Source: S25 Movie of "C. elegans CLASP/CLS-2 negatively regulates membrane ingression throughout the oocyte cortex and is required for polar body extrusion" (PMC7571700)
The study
The authors film live C. elegans oocytes during meiosis I, when excess chromosomes are discarded into a small polar body, and compare controls with oocytes lacking the spindle assembly proteins CLS-2 (a CLASP), KLP-18 or MEI-1. They ask how the spindle and the cell cortex relate to polar body extrusion.

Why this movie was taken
It is the control for a comparison with cls-2 mutants. By its caption, three control oocytes, cut out of the worm (ex utero), are shown side by side. Green is mNeonGreen::ANI-1 (anillin, an actomyosin-associated scaffold protein); magenta is mCherry::H2B (histone, chromosomes). The caption and the in-text citation order disagree, so the identity is not fully certain. Spinning disk confocal; stacks were taken every 10 s with 1 µm Z-spacing, so 37 frames would span about 6 min. Projection method is not stated for this movie. No clock or scale bar. Green signal outside the oocytes can come from nearby gonad or other embryos.

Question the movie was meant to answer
How is anillin distributed over the oocyte cortex during meiosis I, and does this change with time?

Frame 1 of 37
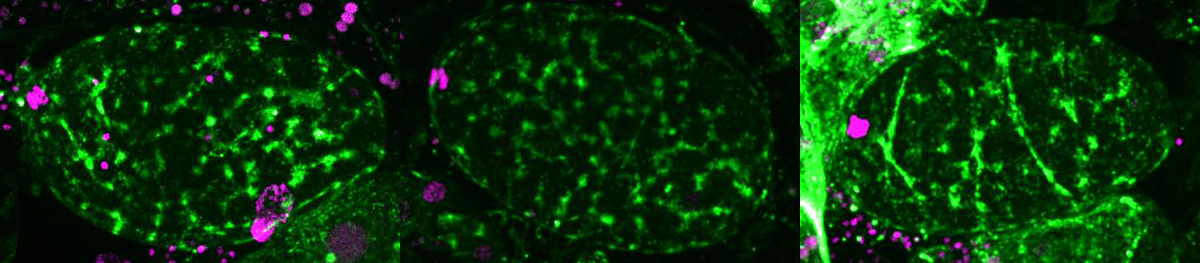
Each of these three cells is a C. elegans oocyte in meiosis I, preparing to discard half of its homologous chromosomes with very little cytoplasm. From other work, a small acentrosomal spindle sits at the cortex at one end and shortens and rotates as anaphase approaches. RhoA-driven actomyosin then contracts over the whole cortex, while a ring above the spindle ingresses and pinches off the polar body. Anillin (ANI-1) binds actin, myosin and active RhoA, and in this oocyte helps turn the ring into a tube around the midzone. The movie asks where anillin gathers on the cortex, and when, in cells with normal spindles.

The cortex is already organised for contraction: anillin is concentrated in patches and short strands across the surface rather than only near the chromosomes. In the third oocyte it also lines long bands crossing the cell, probably shallow furrows of the contracting cortex. H2B marks a compact chromosome mass at one end of each oocyte; the second oocyte's is split into two lobes, possibly early anaphase, though one frame cannot settle this. No anillin ring is resolved around any of these masses. The intense anillin beside the third oocyte belongs to neighbouring tissue, and the scattered H2B bodies outside are other nuclei.

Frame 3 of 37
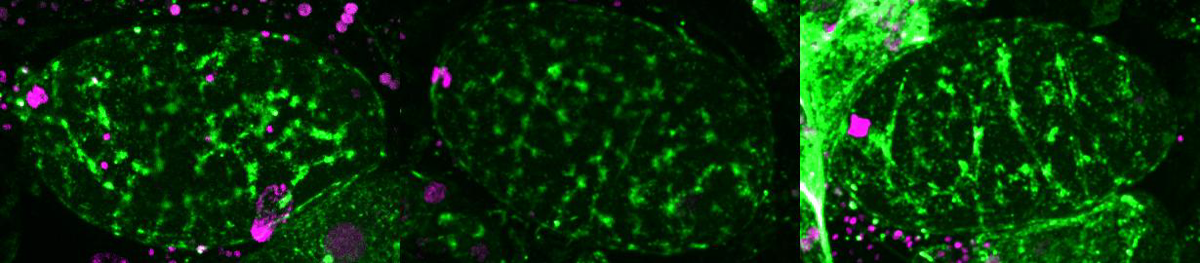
The oocyte cortex is being rebuilt continuously: over about 20 s, anillin patches in all three cells change shape, join or fade, while the chromosomes barely move. In the first oocyte, patches in the half away from its chromosomes link into branching strands. The third oocyte's long bands thin and break into beads, most clearly along the lower part of the longest one, as a new strand lines up toward the opposite pole. Turnover this fast fits actomyosin foci that assemble, contract and disassemble, probably in response to local RhoA activity, although neither myosin nor RhoA is labelled. If the bands do mark shallow furrows, some are probably relaxing, but anillin could also be leaving folds that persist.

The second oocyte's H2B lobes splay at one end yet stay close or touching at the other, so this interval does not establish anaphase. The first and third masses remain compact, and anillin still forms no resolved ring beside any of them.

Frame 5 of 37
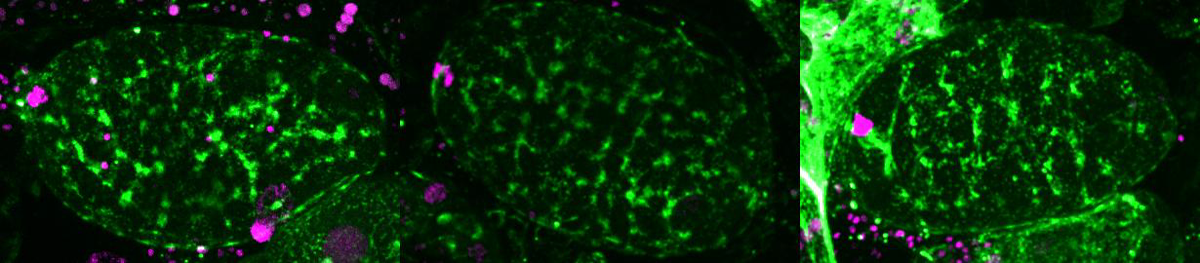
The third oocyte is taking apart most of its long anillin bands while keeping one. Over these 20 s, the bands across its middle lose their thin connecting stretches and become rows of separate patches, but the band nearest the chromosomes stays largely continuous. The shorter-lived bands therefore behave like actomyosin assemblies that disperse, whereas the persistent one may mark a more stable fold; membrane is not labelled, so its depth is unknown. A thick anillin branch joins this band and now abuts the chromosome mass. It was already present at frame 3, so it is not a newly formed ring, and overlap in depth could make the contact only apparent.

In the first two oocytes anillin patches keep remodelling into short strands, spread widely over the cortex rather than focused at the chromosomes. The second oocyte's H2B lobes are still an arch joined at one end, but the other ends are swinging apart: the spacing between lobe centres has grown by roughly a quarter since the start. That begins to favour anaphase, though a turning spindle could also open the arch.

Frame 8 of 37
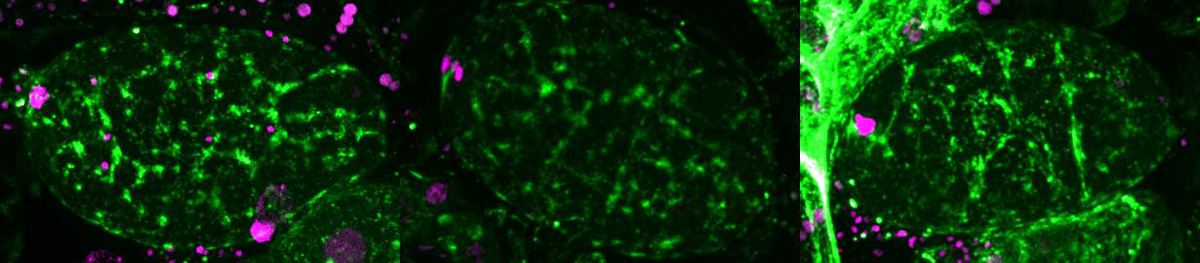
The third oocyte is building a new anillin band in the half away from its chromosomes while the old one beside them decays. Over about 30 s, scattered patches in the far half line up within 10 s and then join into a long, nearly continuous band, while the band beside the chromosomes thins and breaks and its branch shrinks to beads. The new band forms where the patches already lay, so this is local actomyosin assembly in one region and loss in another rather than a band travelling along the cortex. My earlier suggestion that the band near the chromosomes marked a stable fold is weakened. Tension could align the filaments; new furrowing could also gather anillin into a line.

The first oocyte likewise builds long strands in the half away from its chromosomes, one curving around an anillin-poor patch, so this remodelling is not confined to one cell. Anillin also begins to rise around its chromosome mass.

In the second oocyte, the H2B arch opens into two lobes side by side with a narrow gap, their spacing still increasing, which favours early anaphase. An anillin strand runs along the cortex from the outer lobe, but no ring is resolved.

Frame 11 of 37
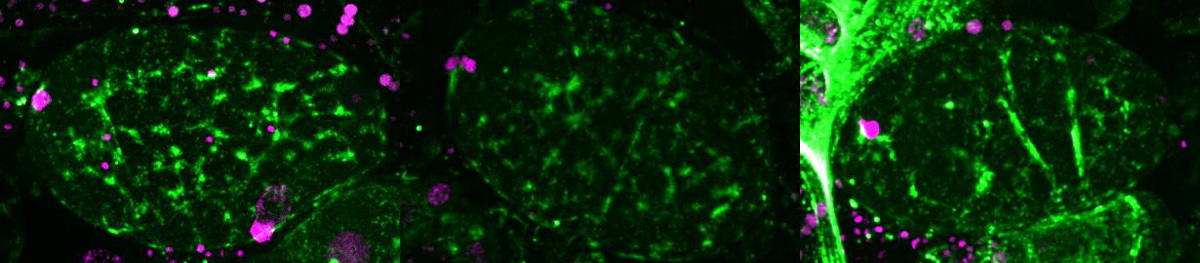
The third oocyte is concentrating its cortical anillin into a few long bands. A new oblique band appears beside the existing far-half band within about 10 s and thickens over the next 20 s, while the small patches around it largely disappear and the band near the chromosomes dissolves. Like the band before it, this one forms in place. Actomyosin contraction could gather anillin into aligned bundles or deepening folds; neither is labelled.

Beside this oocyte's chromosomes, anillin overlaps the H2B mass increasingly on its outer, cortex-facing side, with a second focus on its inner side. This is possibly early local recruitment, though no ring is resolved.

The first oocyte does the same: over 20 s an anillin arc lines the cortex-facing side of its still-compact chromosomes, while its wider cortex keeps a patchy network and its far curved strand fragments. Recruitment next to the chromosomes is therefore shared by two of the cells.

In the second oocyte, the H2B lobes move farther apart and line up across the cortex, one outer and one inner, strengthening the case for anaphase. The anillin strand points into the gap between them, where a furrow would be expected, but could be one in edge view or simply cortex.

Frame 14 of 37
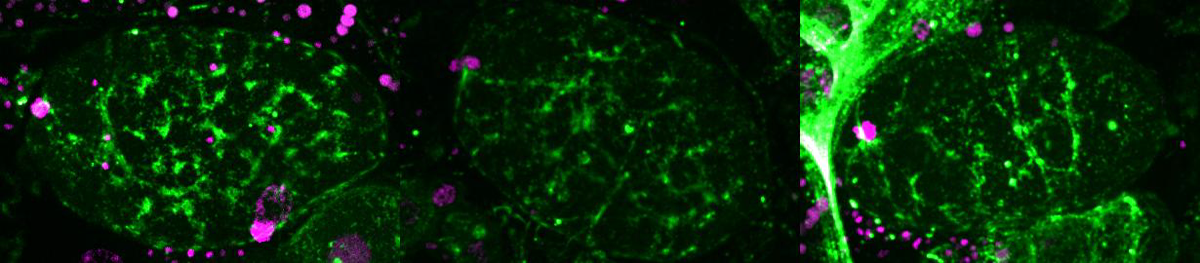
The third oocyte is probably entering anaphase with anillin positioned where its chromosome sets part. Over 30 s the small H2B bump on its outer side grows into a distinct lobe, and anillin now lies between this lobe and the larger inner mass. That refines my last note: the signal is no longer simply on the cortex-facing side. A thin anillin strand also runs from this site along the cortex. Together these would fit a polar body furrow forming around the midzone, but no complete ring is resolved and depth overlap could mimic the arrangement.

In the second oocyte anillin strengthens just under the gap between the H2B lobes, which keep about the same spacing, so recruitment here is not simply tracking their separation. A new strand also starts from this point and runs inward across the cortex.

The first oocyte's anillin arc spreads from the outer face of its compact chromosome mass onto the inner face, with a fainter loop overlying the mass. This would fit a ring seen obliquely around chromosomes parting along the viewing axis, but that is a guess.

Meanwhile the third oocyte's long bands persist for about 20 s, thinning, then break into beads within the last 10 s, consistent with rapid actomyosin disassembly or relaxing folds.

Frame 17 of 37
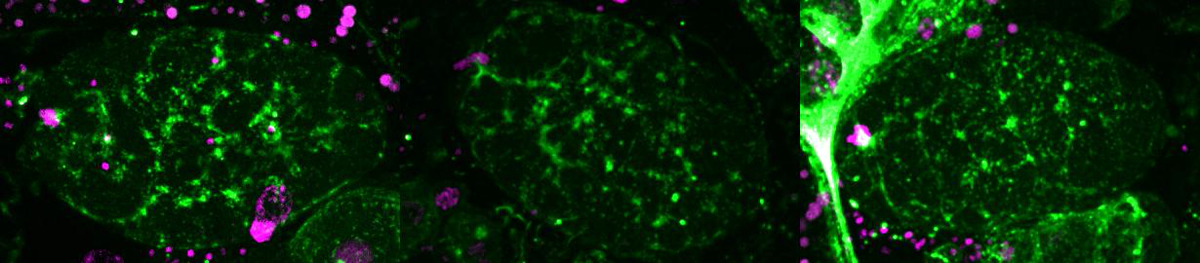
The third oocyte is building up anillin between its separating chromosome sets. Over 30 s the narrow wedge between the H2B lobes widens into a rounded patch overlapping the inner mass, with a small anillin-poorer spot at its centre by the end. This could be a polar body ring seen obliquely, although a true opening is not resolved. The strand along the cortex fades meanwhile, and the long bands stay dispersed as puncta, so anillin persists at the division site while it turns over elsewhere. Whether cortical anillin is redistributed there, or recruited independently by local RhoA activity, cannot be told.

The first oocyte follows the same pattern: its anillin leaves the outer face of the chromosomes and gathers into a focus on their inner, cytoplasm-facing side. Over the same 30 s the mass moves inward by about half its own width and becomes more irregular, with a shallow notch forming in the cell's end. That fits the cortex folding inward around the spindle; spindle repositioning could also contribute, and separation is not yet visible. Its nearby cortical band breaks up, then partly re-forms.

The second oocyte's H2B lobes tilt together, with anillin branching beneath them into a strand across the cortex; no ring is resolved.

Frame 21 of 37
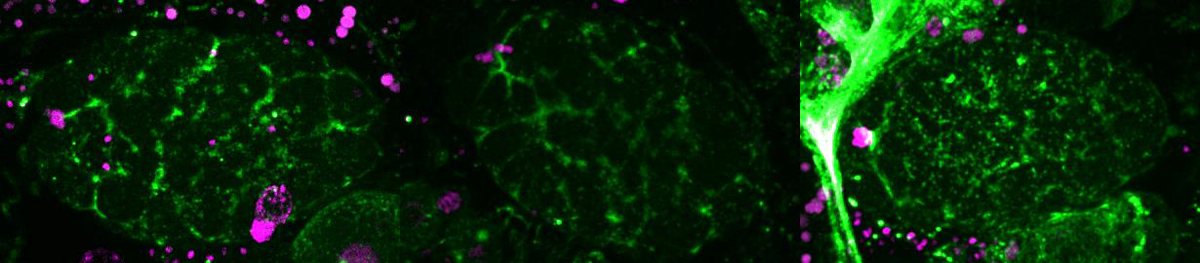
The first two oocytes are folding their surfaces: cortical anillin thins into branched strands, while the third disperses its own into fine puncta. Over 40 s the first oocyte's patches become strands bordering anillin-poor areas, a starburst appears at its far end, and the anillin focus on the inner face of its still-compact chromosomes draws out into a strand reaching the nearby band. In the second oocyte, anillin beneath the H2B lobes becomes a star, and for about 10 s its centre opens into a small loop around a dark spot. This could be a narrow contractile ring seen nearly end-on, or folds crossing. A long strand forms from the near cortex inward as the far half dims. Diffuse anillin in the cytoplasm shows rounded lobes bulging between strands, which favours converging cortical folds, although membrane and myosin are unlabelled.

The second oocyte's lobes keep nearly the same spacing, but the pair moves inward by about that distance, so the folding cortex is probably carrying the spindle with it.

The third oocyte's H2B lobes merge into one rounded mass, and its anillin shrinks to a crescent on the cytoplasm-facing side. This weakens my reading of anillin between separating sets. The crescent could mark the base of a forming polar body, or the sets may now overlap in depth; no ring is resolved there.

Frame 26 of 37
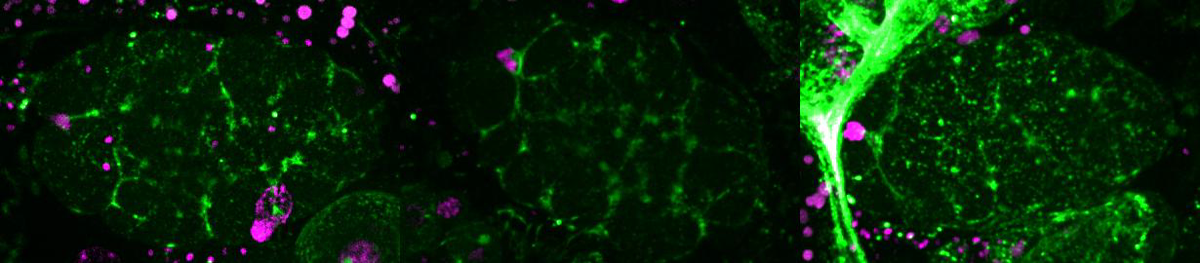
The third oocyte may be finishing polar body extrusion. Over 50 s its rounded H2B mass moves outward, toward the margin, while the anillin crescent on its inner face shrinks to a small contact point and a branched patch of anillin stays behind. This would fit the crescent as the base of a forming polar body whose neck is narrowing. However, the mass keeps almost the same size, so it may still contain both chromosome sets and simply be riding outward as a fold opens. Sealing cannot be judged without a membrane marker.

In the second oocyte the anillin star loses most arms, leaving one deep strand that separates a rounded, anillin-poor bulge at the cell's end from the rest. The H2B lobes overlap closely at the mouth of this crease, then begin to part again, as expected for chromosomes held in a fold beside the contractile ring. Anillin meanwhile spreads into a mesh across its far half, so the earlier dimming there was transient. In other work, the ring forms within this larger contractile network, which also makes shallow ingressions all over the oocyte [PMC10569601].

The first oocyte's outline becomes lobed as its strands lengthen and regroup, including a brief loop. Its chromosomes move farther inward and dim, probably sinking deeper in the fold, at the outer end of a straight anillin strand; they still show no clear separation.

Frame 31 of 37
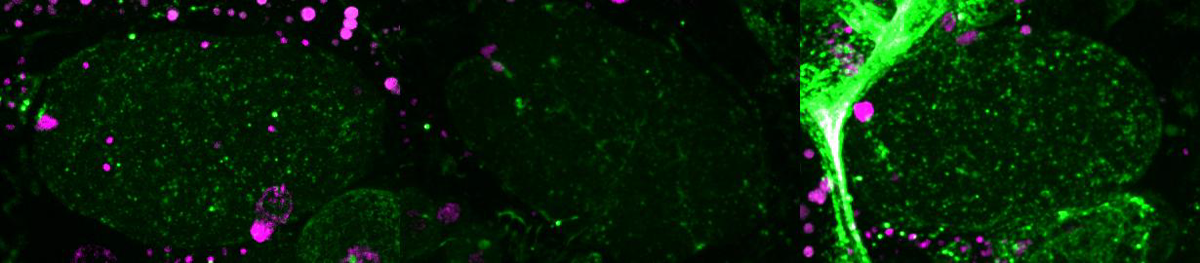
All three oocytes relax their cortex within about 50 s: the first two dismantle their anillin networks, and the third's puncta also dim. The first oocyte's long strands break into fine, evenly scattered puncta, and its lumpy outline smooths to an oval. This supports reading many strands as contractile folds that flatten as actomyosin tension falls. Its chromosome mass returns toward the cell's end and brightens again, so the earlier inward shift was probably cortical deformation. The anillin strand beside it shortens and swings round to become a small patch between the chromosomes and the cell's end, possibly a remnant of a contractile ring or tube. Separation is still not visible.

In the second oocyte, the crease shallows and the network fades almost everywhere, though a focus change could contribute to the dimming. The H2B lobes part again, one outer and one inner. Anillin coats the inner one and extends from it as a short rod, while the strand beyond breaks away. Such a rod would fit the remains of a constricted polar body ring or tube.

The third oocyte's thin anillin link to its rounded H2B mass breaks, leaving a small spot on the mass and a shrinking patch at the oocyte margin. This fits late polar body extrusion, but neither sealing nor a retained chromosome set can be confirmed.

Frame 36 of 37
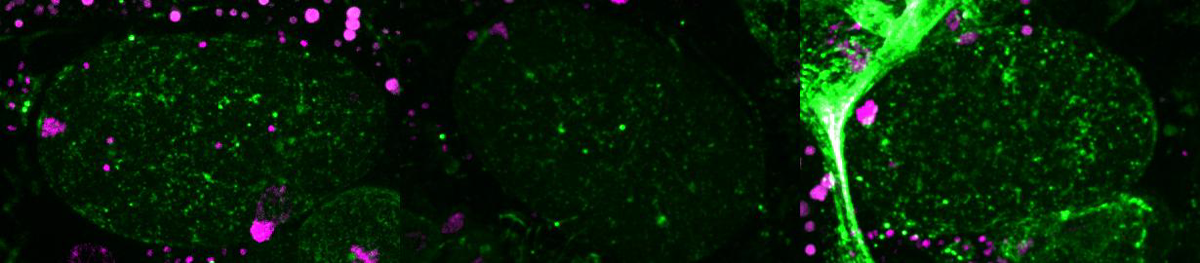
The second oocyte's chromosome sets now sit apart at the cell margin with anillin between them, the clearest sign of polar body formation in the movie. Over 50 s the bulge at the cell's end merges into a smooth outline, the centre-to-centre spacing of the two H2B bodies grows by about half, and the anillin rod comes to lie between the small round outer body and the larger irregular one, fading as it does. This fits a polar body and a retained set flanking the remnant of the contractile ring or tube; the membrane is not labelled, so sealing is still inferred.

The relaxed cortex proves temporary. In the first oocyte, anillin stays as fine, even puncta for about 20 s, then within 10 s gathers into short strands and clusters that partly break up by the end. The third grows a small strand on its upper cortex at the same stage, and the second acquires sparse foci. This fits weak renewed actomyosin assembly, shorter than the earlier bands.

The third oocyte's H2B mass changes from round to lobed, perhaps by turning or as chromosomes become distinguishable. A small anillin signal remains on its inner face while the marginal patch shrinks to a spot. The first oocyte's chromosomes spread and become clumpier without visible separation, and the anillin patch on their outer face fades.

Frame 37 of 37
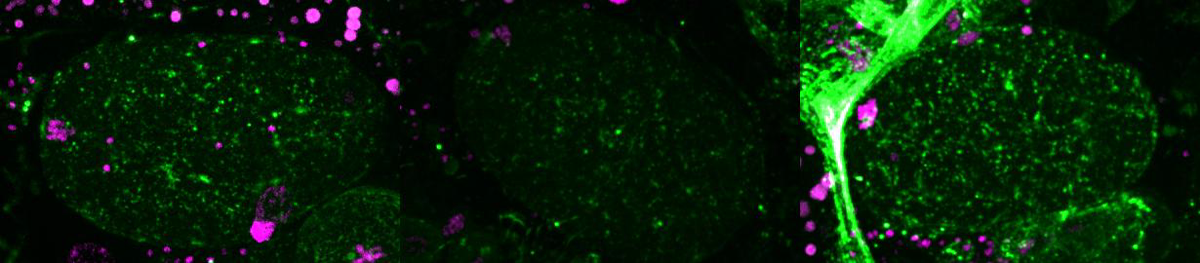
The chromosomes loosen into separable bodies over these last 10 s. In the first oocyte the clumpy mass resolves into distinct pieces, the second oocyte's larger set does the same beside its small round partner, and the third's mass lengthens and becomes ragged at the margin. Chromosomes becoming distinguishable would fit the end of meiosis I, but all three separately filmed cells sharpen in the same frame, so an imaging effect could contribute.

Cortical anillin forms no new band. In the third oocyte a branched cluster on the upper cortex condenses into one compact focus while more small puncta become visible around it; local contraction or sharper imaging could explain this. The first oocyte retains scattered puncta and short strands, and the second stays sparse.

Across the movie, control anillin is spread widely over the cortex, repeatedly joining into strands and dispersing within tens of seconds, then settling largely into puncta. It also concentrated beside the chromosomes in all three oocytes. A ring-like loop appeared only briefly, in the second, which ended with an anillin remnant between two chromosome bodies. Extrusion is therefore likely in that cell but unproven in the other two. Their cortical patterns differed early, yet all three relaxed together late, so a difference in stage is probably small.

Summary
In C. elegans meiosis I, an oocyte discards chromosomes through a small local ingression while actomyosin contracts over its whole cortex; anillin links actin, myosin and active RhoA. Assuming 10 s per frame, the three control oocytes began with anillin in patches, short strands and, in the third, long bands. These remodelled within 10–30 s. The third rebuilt bands in place at about 70–120 s, then dispersed them into puncta by about 130–140 s. Anillin gathered beside the chromosomes in all three cells: in the first it shifted from their outer to their inner face by about 160 s; in the second it collected under the gap between separating H2B lobes and briefly formed a small loop at about 190 s; in the third it peaked at about 160–170 s. The first two formed branched, fold-like networks around 200–250 s, and their chromosomes were drawn inward. Bright cortical anillin fell in all three at about 250–300 s and outlines smoothed. The second oocyte then showed two chromosome bodies flanking an anillin rod, probably a polar body and retained set. The first never visibly separated its chromosomes; the third's mass moved to the margin without shrinking. Weak clusters reappeared at about 330–360 s.

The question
Anillin is spread over the whole cortex, not confined to the chromosomes, and its arrangement changes strongly with time. Patches and strands (frames 1 and 8) turn over and form networks in the first two oocytes (frame 26), then give way to fine, scattered puncta (frames 31–37). The third makes the change to puncta earlier (by frame 17). Anillin also concentrates beside the chromosomes in every cell. The movie answers clearly for overall pattern and change, but only partly for meiotic timing and the polar body ring: one brief loop (frame 20, second oocyte) is the only ring-like structure, whereas a rotated projection from another control oocyte in this study shows an anillin ring closing around the chromosomes, so viewing angle probably hides it here. The extent of bright anillin fell far more than the diffuse background, so bleaching alone does not explain the loss, although it and focus changes may contribute, especially in the second oocyte. The caption's uncertain identity and absence of mutants here limit comparison.

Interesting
First, the third oocyte lost its long bands about 30 s before its chromosome-associated anillin peaked, and kept that signal much longer. Local and global anillin may be controlled separately, even though the ring is reported to form within the wider network [PMC10569601]. I am moderately confident of the order in this one cell; more oocytes with a RhoA activity reporter and labelled myosin, aligned to anaphase onset, would test it.

Second, strands often bordered anillin-poor areas, the cells bulged between them, and outlines smoothed as strands vanished. Many late strands are probably contractile folds rather than flat bundles. A membrane-labelled control from this study also shows folds that form and flatten. Confidence is moderate to good for the late networks, lower for the early bands; a membrane marker in the same cells, plus myosin inhibition, could distinguish these.

Third, chromosomes in the first two oocytes were drawn inward as folds formed, and returned to the margin as the folds relaxed. The cortex may carry the spindle into a cleft; a membrane-labelled control shows chromosomes held in such a cleft and released. Anaphase along the viewing axis could also contribute in the first cell. Confidence is moderate; tubulin and membrane labels, with laser cutting of a strand, would test this.

